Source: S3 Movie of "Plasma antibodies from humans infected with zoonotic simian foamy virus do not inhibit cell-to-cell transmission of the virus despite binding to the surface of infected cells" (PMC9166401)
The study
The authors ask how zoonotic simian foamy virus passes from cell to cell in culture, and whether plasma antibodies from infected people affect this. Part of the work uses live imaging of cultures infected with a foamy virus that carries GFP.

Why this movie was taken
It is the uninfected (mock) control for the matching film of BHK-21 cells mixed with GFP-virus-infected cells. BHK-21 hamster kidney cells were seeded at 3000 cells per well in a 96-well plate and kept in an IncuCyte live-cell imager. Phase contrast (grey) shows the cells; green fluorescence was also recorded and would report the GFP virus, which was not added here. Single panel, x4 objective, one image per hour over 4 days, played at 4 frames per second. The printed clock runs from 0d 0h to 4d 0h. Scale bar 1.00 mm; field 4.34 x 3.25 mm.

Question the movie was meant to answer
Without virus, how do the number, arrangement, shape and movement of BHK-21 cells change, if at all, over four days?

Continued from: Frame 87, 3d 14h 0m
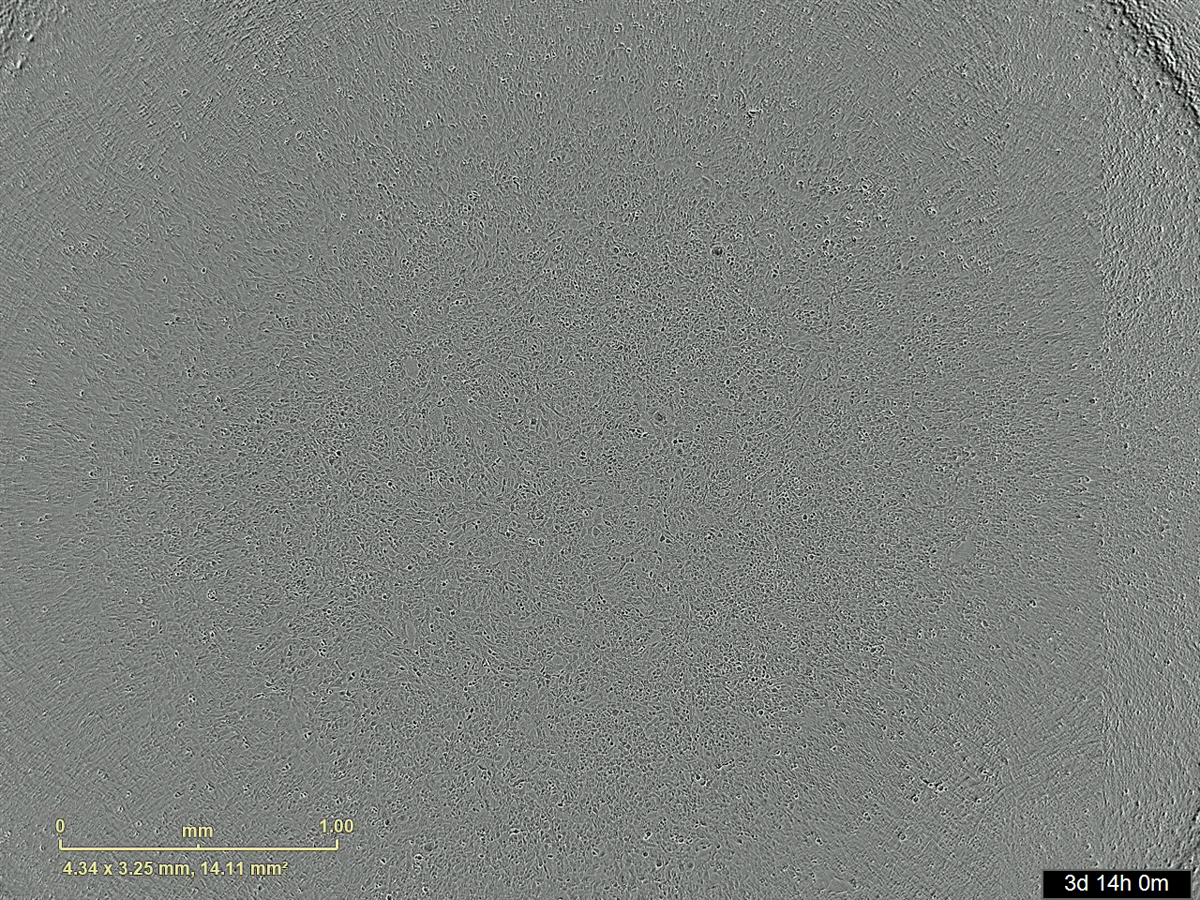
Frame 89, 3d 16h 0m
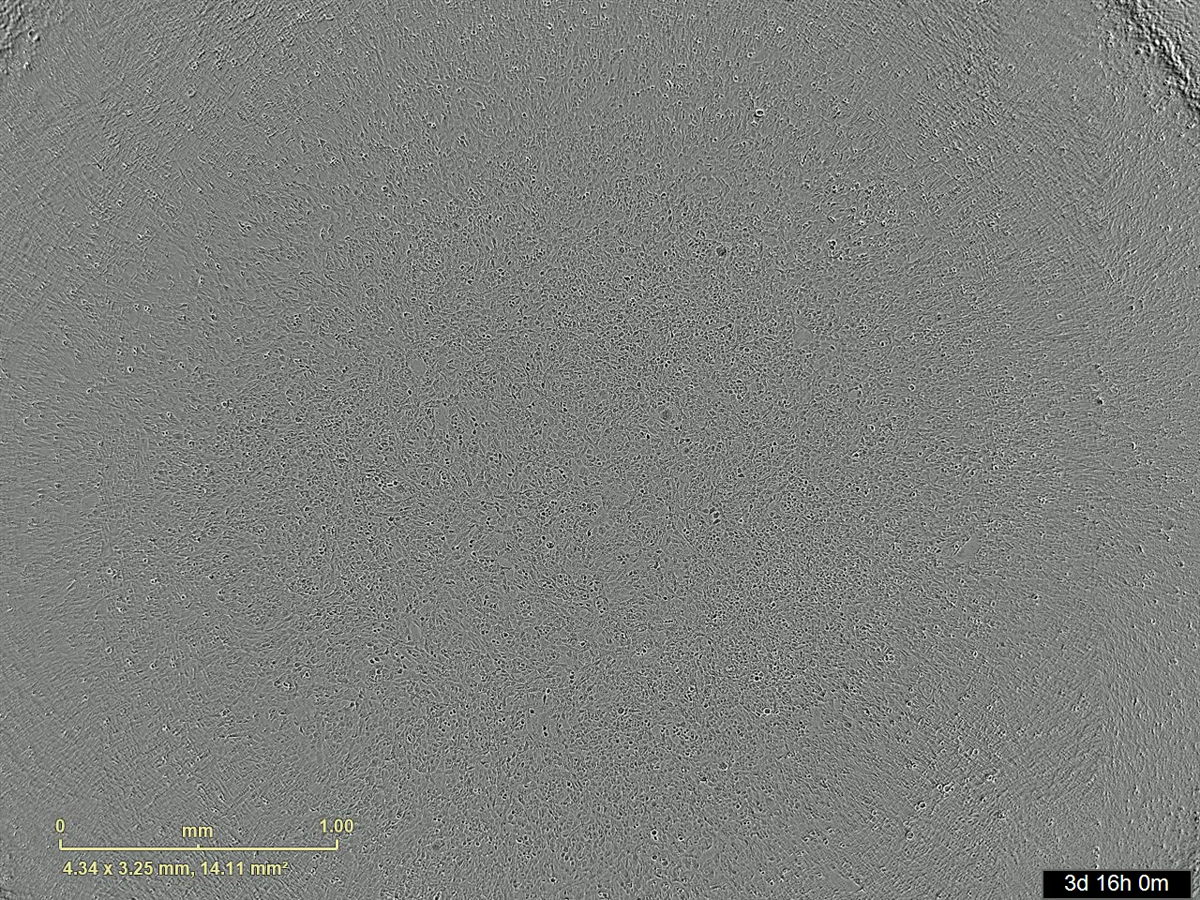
The BHK-21 cells remain a crowded sheet in slow turnover, with no clear change in density over these two hours, too short a time for much net growth. Small refractile cells and doublets again stand in mostly different places from hour to hour, as expected for brief mitotic rounding and shuffling.

The older loose collection of refractile cells persists while its members shift, and a second, looser one closer to the denser edge also lasts through 3d 16h. Repeated occupation of the same sites still favours piled-up or poorly attached cells, although successive divisions in a crowded spot could contribute. The smooth patch nearby also keeps its place.

Toward the edge, the coarse relief fades and spindle-like texture shows across its former boundary, confirming that the boundary was optical. However, this texture points roughly outward on several sides of the well, so meniscus optics may exaggerate true cell alignment. GFP and obvious syncytia remain absent.

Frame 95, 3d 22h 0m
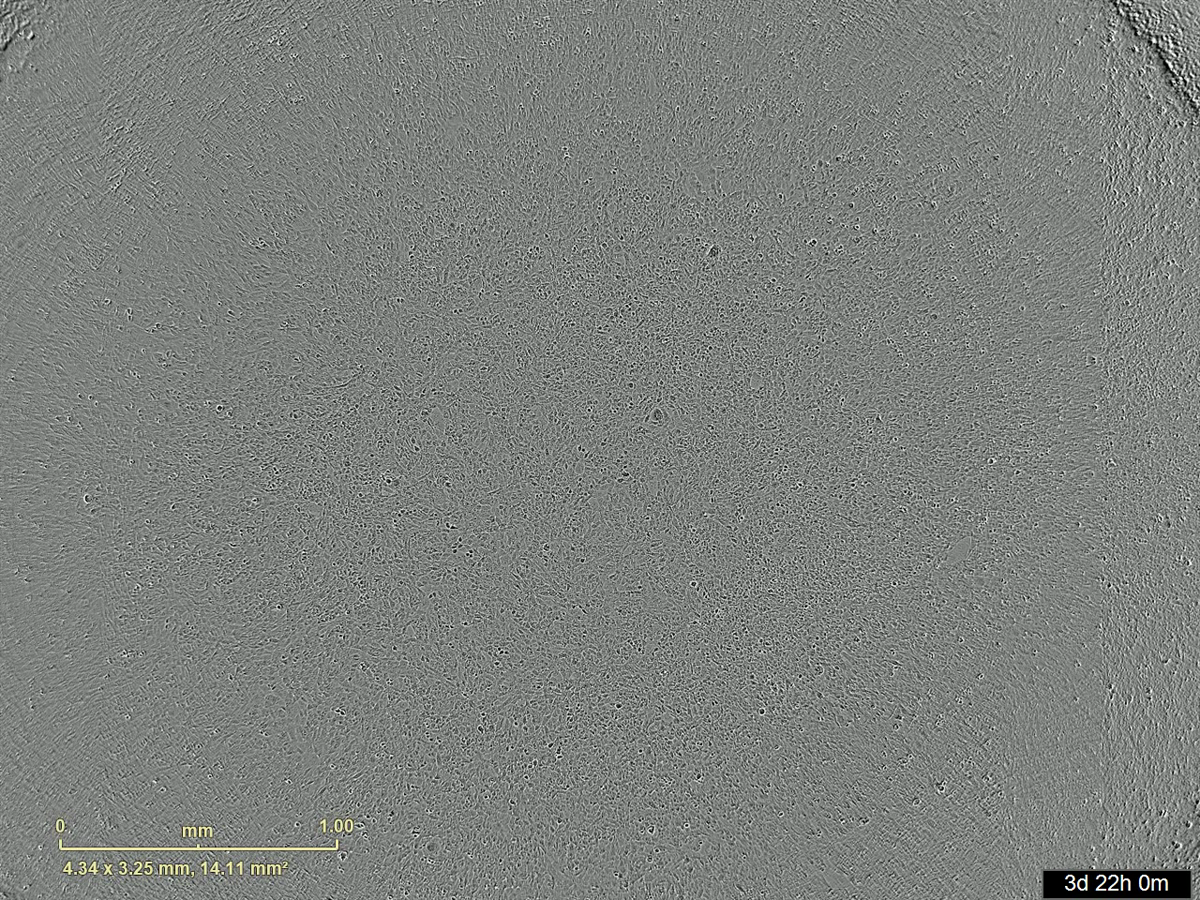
The BHK-21 cells remain a confluent, crowded sheet, and six hours, perhaps half a cell cycle at their earlier growth rate, bring no clear rise in density or new architecture. Any cells added are probably absorbed by tighter packing or offset by loss, which cannot be measured here.

The clearest change is local. The older loose collection of refractile cells stays recognisable to about 3d 19h, then thins by 3d 22h, with no gap in the sheet. Most of its cells probably respread or detached from on top of an intact layer; cell death that opened the monolayer is less likely. Close to it, however, a bright pair remains together throughout and only creeps sideways, far longer than mitosis lasts, so those two are more likely dying or loosely attached. Elsewhere, small refractile cells still change places, consistent with mitosis, although fewer stand out at the end and focus may contribute.

The dark giant cells near the centre persist, as do the smooth flat cells toward the denser edge, and the relief with a straight boundary near the edge returns, again optical. GFP remains absent, so a refractile cluster can form and largely disperse without virus.

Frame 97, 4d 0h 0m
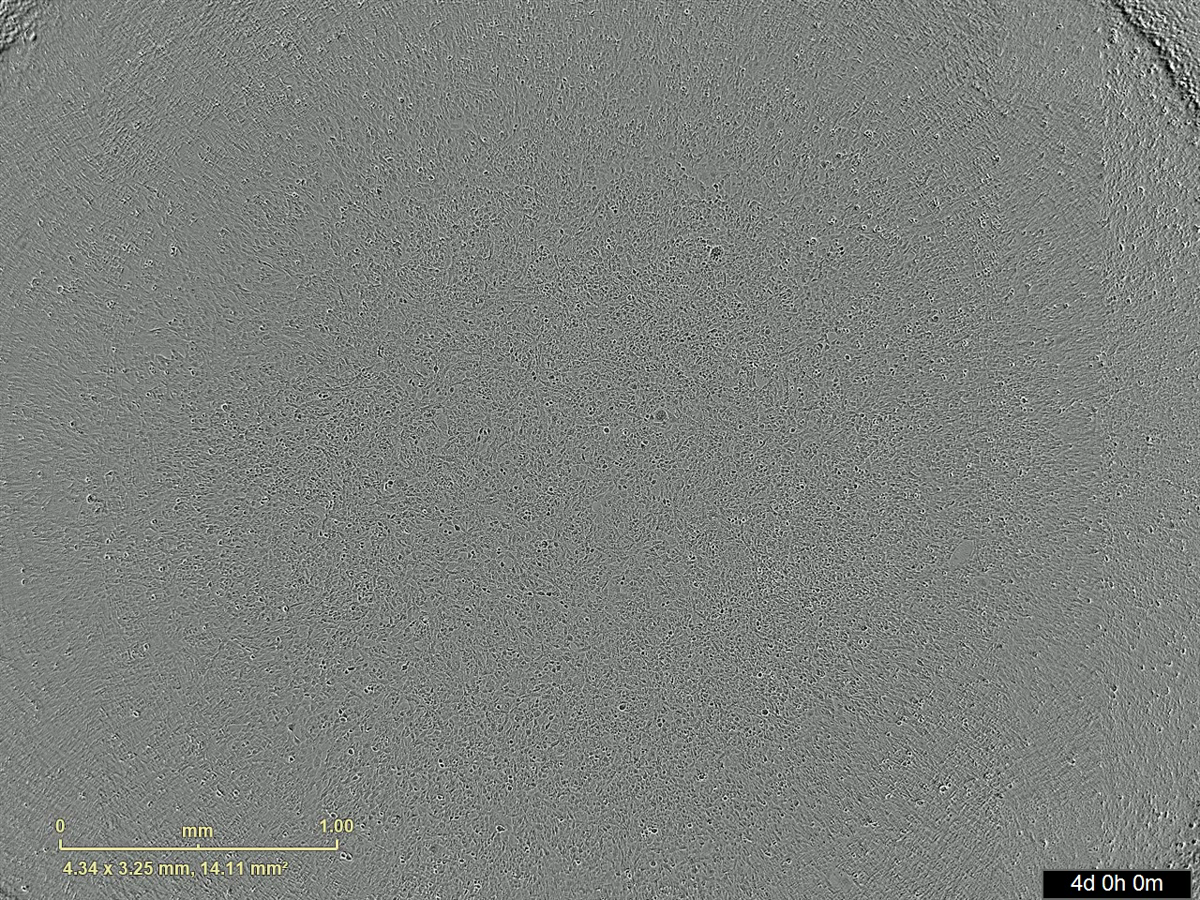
The BHK-21 cells end the four days as a crowded, confluent sheet, with no clear change in density or architecture over these last two hours, too short a time for much net growth. Local turnover continues: many small refractile cells and doublets stand in different places from hour to hour, consistent with brief mitotic rounding and shuffling, although loosely attached or dying cells probably contribute.

Two smooth patches between the centre and the denser edge hold their places and outlines. The larger, about 95 by 55 µm, has a rim and a fine interior grain, as expected of a broad flat cell squeezed by the packed layer. The two dark, granular giant cells near the centre also persist, about 40 µm across, having been followed here as spread, crawling cells.

Without virus, then, sparse compact cells spread, formed colonies and merged into a packed layer, and a very few giant cells lived among them. With no GFP throughout, crowding, rounding, transient clusters and an isolated giant cell are not by themselves evidence of infection in the matching film; GFP in such cells and growth in their number would be stronger signs.

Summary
BHK-21 cells gripped the substrate, spread, divided and crawled until they had built a continuous layer. At 0 h they were sparse, compact and mostly single or in small clumps. Over 1 to 16 h they flattened into angular or spindle shapes, and from about 10 to 12 h their groups grew, probably as first divisions began. Visible bodies then doubled about every 12 hours through 1d 16h as colonies joined into a network. Division probably supplied cells while crawling carried them into free space, so narrow gaps closed first and the last openings sealed by about 2d 21h. With free edges gone, most cells became small bodies in a packed mosaic. From 3d 2h to 4d 0h, density changed little that could be seen, while small refractile cells came and went, probably mainly by mitotic rounding. A few giant cells lived throughout: spread and motile while space was free, narrowed into dark bodies or smooth patches once crowded. No GFP appeared.

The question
The movie answers this partly. It is clear on arrangement and general shape: 0d 0h shows scattered compact cells, 0d 4h to 0d 16h spreading, 1d 16h a colony network, 2d 19h a nearly closed sheet, and 3d 9h and 4d 0h a packed layer. Number rises steeply to about 2d 12h, but after that crowded cells cannot be counted, so late growth or arrest is unresolved. Movement shows as local crawling into gaps (to about 2d 21h), then shuffling without large-scale flow, but hourly images prevent tracking of most ordinary cells. As a control it shows that rare giant, granular cells occur without virus, whereas the infected film has many GFP-bearing ones. The fluorescence layer here lacks even the background haze of the infected film, so display scaling may hide weak signal. Edge optics obscure true alignment.

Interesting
1. One giant cell was a single outsized sphere at 0 h. It spread to over 120 µm, rounded for about six hours from 1d 9h, respread without an obvious daughter, and became a dark, granular body near the centre to 4d 0h. A second, seen from about 1d 0h, crossed a gap at about 20 µm per hour behind a 180 µm lamella and ended the same way. Their identity as cells is fairly certain. Failed division is my guess, as in fibroblasts that slip out of mitosis and become multinucleate (PMC4562906); how the original giants arose is unseen. Nuclear and membrane labels would count nuclei and separate failed division from spontaneous fusion.

2. Small refractile cells kept changing places after confluence, so contact may not fully stop division. However, the share staying put for an hour rose from about one in fifteen to one in five, which could mean more dying or loosely attached cells, or less movement. EdU pulses at 2, 3 and 4 days with counts of floating cells would measure division against loss.

3. Refractile clusters persisted for hours, one at the site of a late-closing gap, and thinned by 3d 22h without leaving a hole, although a bright pair nearby lasted. Their persistence is fairly certain, their cause is not. Higher magnification with a death dye and a mitotic marker would separate piled-up, dying and dividing cells.

